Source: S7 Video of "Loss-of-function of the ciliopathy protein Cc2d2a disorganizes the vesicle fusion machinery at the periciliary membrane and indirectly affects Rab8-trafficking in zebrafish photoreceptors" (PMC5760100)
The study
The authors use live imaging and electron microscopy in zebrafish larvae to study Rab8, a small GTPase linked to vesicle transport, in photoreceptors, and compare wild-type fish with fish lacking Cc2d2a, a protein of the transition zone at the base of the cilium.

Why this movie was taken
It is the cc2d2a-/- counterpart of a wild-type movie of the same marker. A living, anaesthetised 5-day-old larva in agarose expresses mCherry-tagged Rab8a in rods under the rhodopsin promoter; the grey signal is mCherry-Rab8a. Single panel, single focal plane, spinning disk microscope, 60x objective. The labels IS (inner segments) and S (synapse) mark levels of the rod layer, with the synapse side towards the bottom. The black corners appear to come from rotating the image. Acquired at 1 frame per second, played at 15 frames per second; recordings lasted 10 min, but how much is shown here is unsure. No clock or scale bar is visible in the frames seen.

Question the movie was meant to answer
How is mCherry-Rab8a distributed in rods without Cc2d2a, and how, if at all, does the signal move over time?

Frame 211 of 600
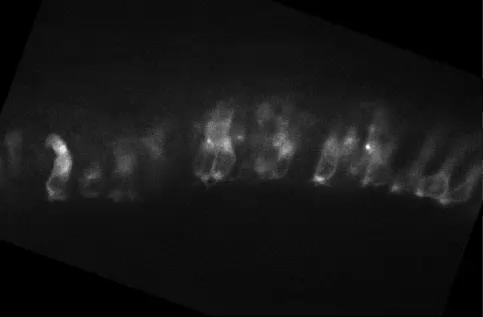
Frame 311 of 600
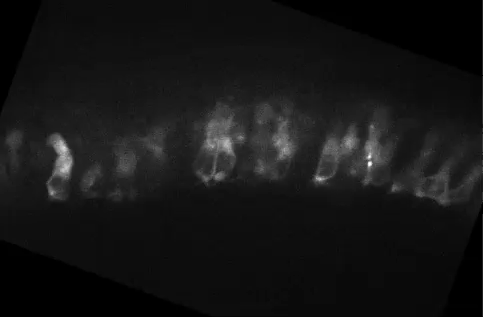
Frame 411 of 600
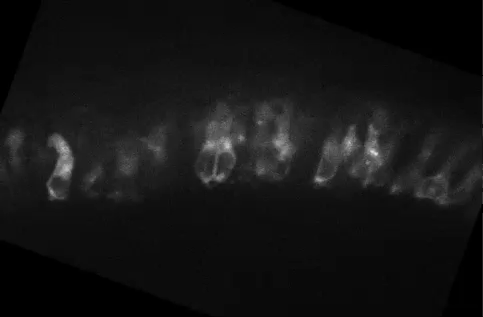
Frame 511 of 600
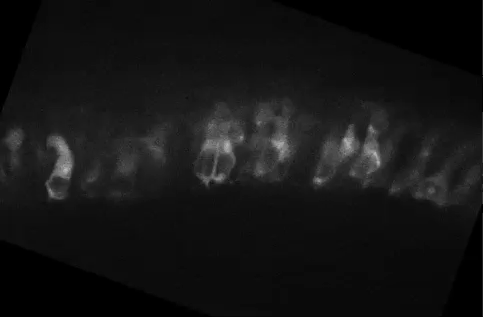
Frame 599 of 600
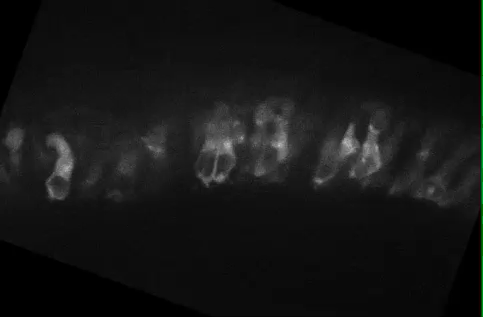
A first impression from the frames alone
One Rab8a punctum turns back and forth at nearly regular intervals in a confined stretch. The notes place the turns near 7:10, 7:26, 7:39, 7:57 and 8:13, so four consecutive legs last about 13 to 18 s. Earlier legs (3:30 to 4:02 and back) took about 30 s, and the leg after 8:13 again took about 31 s. Fixed apical and synaptic spots in the same rod rule out whole-cell motion. Opposed motors are known to cause reversals, but a similar turning time and repeated turning zones would suggest a confined oscillator, such as a load-dependent tug of war or a track with regulated ends, rather than random switching. Five turns are too few to establish a rhythm.

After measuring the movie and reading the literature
Shuttling Rab8a spot reverses, but not rhythmically
A bright Rab8a spot in one mutant fish rod really runs to and fro near the nucleus, but four similar turning times in a row are about what chance switching gives, and spots in normal fish also shuttle.

Untested first: the cause of these turns cannot be reached from this movie, which has no motor, microtubule or nuclear marker, and the claim rests on one track in one rod.

Rab8 marks carriers thought to bring opsin towards the base of the cilium. In this cc2d2a mutant rod a bright Rab8a spot runs back and forth beneath the inner segment, and the first reader thought its turns nearly regular.

The turns are real: all six named turns were found within three frames, at 427, 446, 460, 477, 495 and 524. Fixed bands and small registration shifts exclude motion of the whole rod.

The single identity is weaker. Two spots part and re-join between about 420 and 438, the spot stretches into a second signal on the nuclear flank between 503 and 521, and two tracks leave after 524.

The rhythm does not stand. Eleven legs up to 524 run from 14 to 50 s, with a CV of 0.42, and the four alike (19, 14, 17, 18 s) were chosen after seeing them. Memoryless switching between two limits, matched to the real track in leg count and spread, gives four legs at least as alike in 34% of 9,234 tracks. The spectrum is no more peaked than AR(1) surrogates (p = 0.20 to 0.66). A simulated oscillator with 20% jitter gives a CV of 0.19.

Some measurements go the other way. Shuffling the eleven legs gives p = 0.024, and step bootstraps give 0.03 to 0.07. Short legs came late in this track. That is uncorrected for choice of window and needs only a change in mean leg time.

Two ideas that I had kept open fail. Apical turns are tighter than basal ones, but random tracks match this often (16% and 41%). A neighbour lies near 3 of 6 basal turns, no more than the base rate of 49 to 81%.

Shuttling in a short stretch appears in all four other movies opened, three of them wild type, with no sustained period in 12 tracks; one wild-type rod gives 12, 10, 13, 17 and 9 s.

The source paper already describes apico-basal shuffling and plots long trajectories with small displacement, in wild type and mutant alike, without reversal times. Purified vesicles with dynein and kinesin-3 reverse by chance motor binding, so irregular turns need no new mechanism. I judge this ordinary shuttling, already reported.

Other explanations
1. Confined oscillator: about 5%. For: four alike legs, leg-shuffle p = 0.024. Against: matched memoryless null 34%; spectra not above surrogates; overall CV 0.42. Turn zones also fail: apical SD 2.4 px and basal SD 5.0 px (6 turns each), but matched random tracks have apical turns as tight in 16% and an SD ratio as large in 41%.
2. Reversal on meeting another carrier: about 5%, lowered. Three of 6 basal turns (446, 477, 524) and 2 of 6 apical turns have a neighbour within 7 px, against a base rate of 49% of windows before frame 425 and 81% after. No enrichment. The visual impression of contact is explained by crowding.
3. Exchange of puncta at crossings: may affect the last leg and all later ones (perhaps 50%); unlikely for 437-500. It would alter the leg list, not make a rhythm.
4. Whole-cell or focus motion: under 2% in-plane.
5. Special to the mutant: under 5%; wild-type rods shuttle too, but matched wild-type statistics were not obtained.

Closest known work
Nearest: PMC5760100 (opened), same marker, cell type, mutant and shuttling; it leaves reversal times unmeasured, so the only thing new here is a list of leg times from one track, which shows no clock. PMC3555742 (opened): 2012 abstract on cc2d2a zebrafish, 'complex and highly dynamic movements of Rab8 puncta'; no timing. PMC10662051 (opened in passages): dynein plus kinesin-3 vesicles reverse in vitro by chance motor attachment and detachment, no regulator; not Rab8 or rods. PMC2582182 (opened in passages): fly lipid droplets, runs ended by reversals, run lengths under BicD control; different cargo, no periodicity in the passages read. PMC9232216 (abstract only): engineered axonemal dynein oscillation; distant.

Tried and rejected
Repeated frames (none); drift; tracker stiffness and turn threshold; leg permutation, 12 telegraph settings, step bootstraps, AR(1) spectra; matched telegraph null, turn-zone spread, neighbour test; 12 tracks in four movies. My first report suggested that apical turns are better fixed and that basal turns come at contact; a check does not support either, and both are withdrawn. The S6 run 6, 6, 6, 7 is in a noisy, swap-prone track and is not counted. Could not be tested: motors, depth, other mutant Rab8a animals. Displayed pixel size is unknown; if unscaled from 210 nm, 0.7 px/s is about 0.15 um/s (inference).

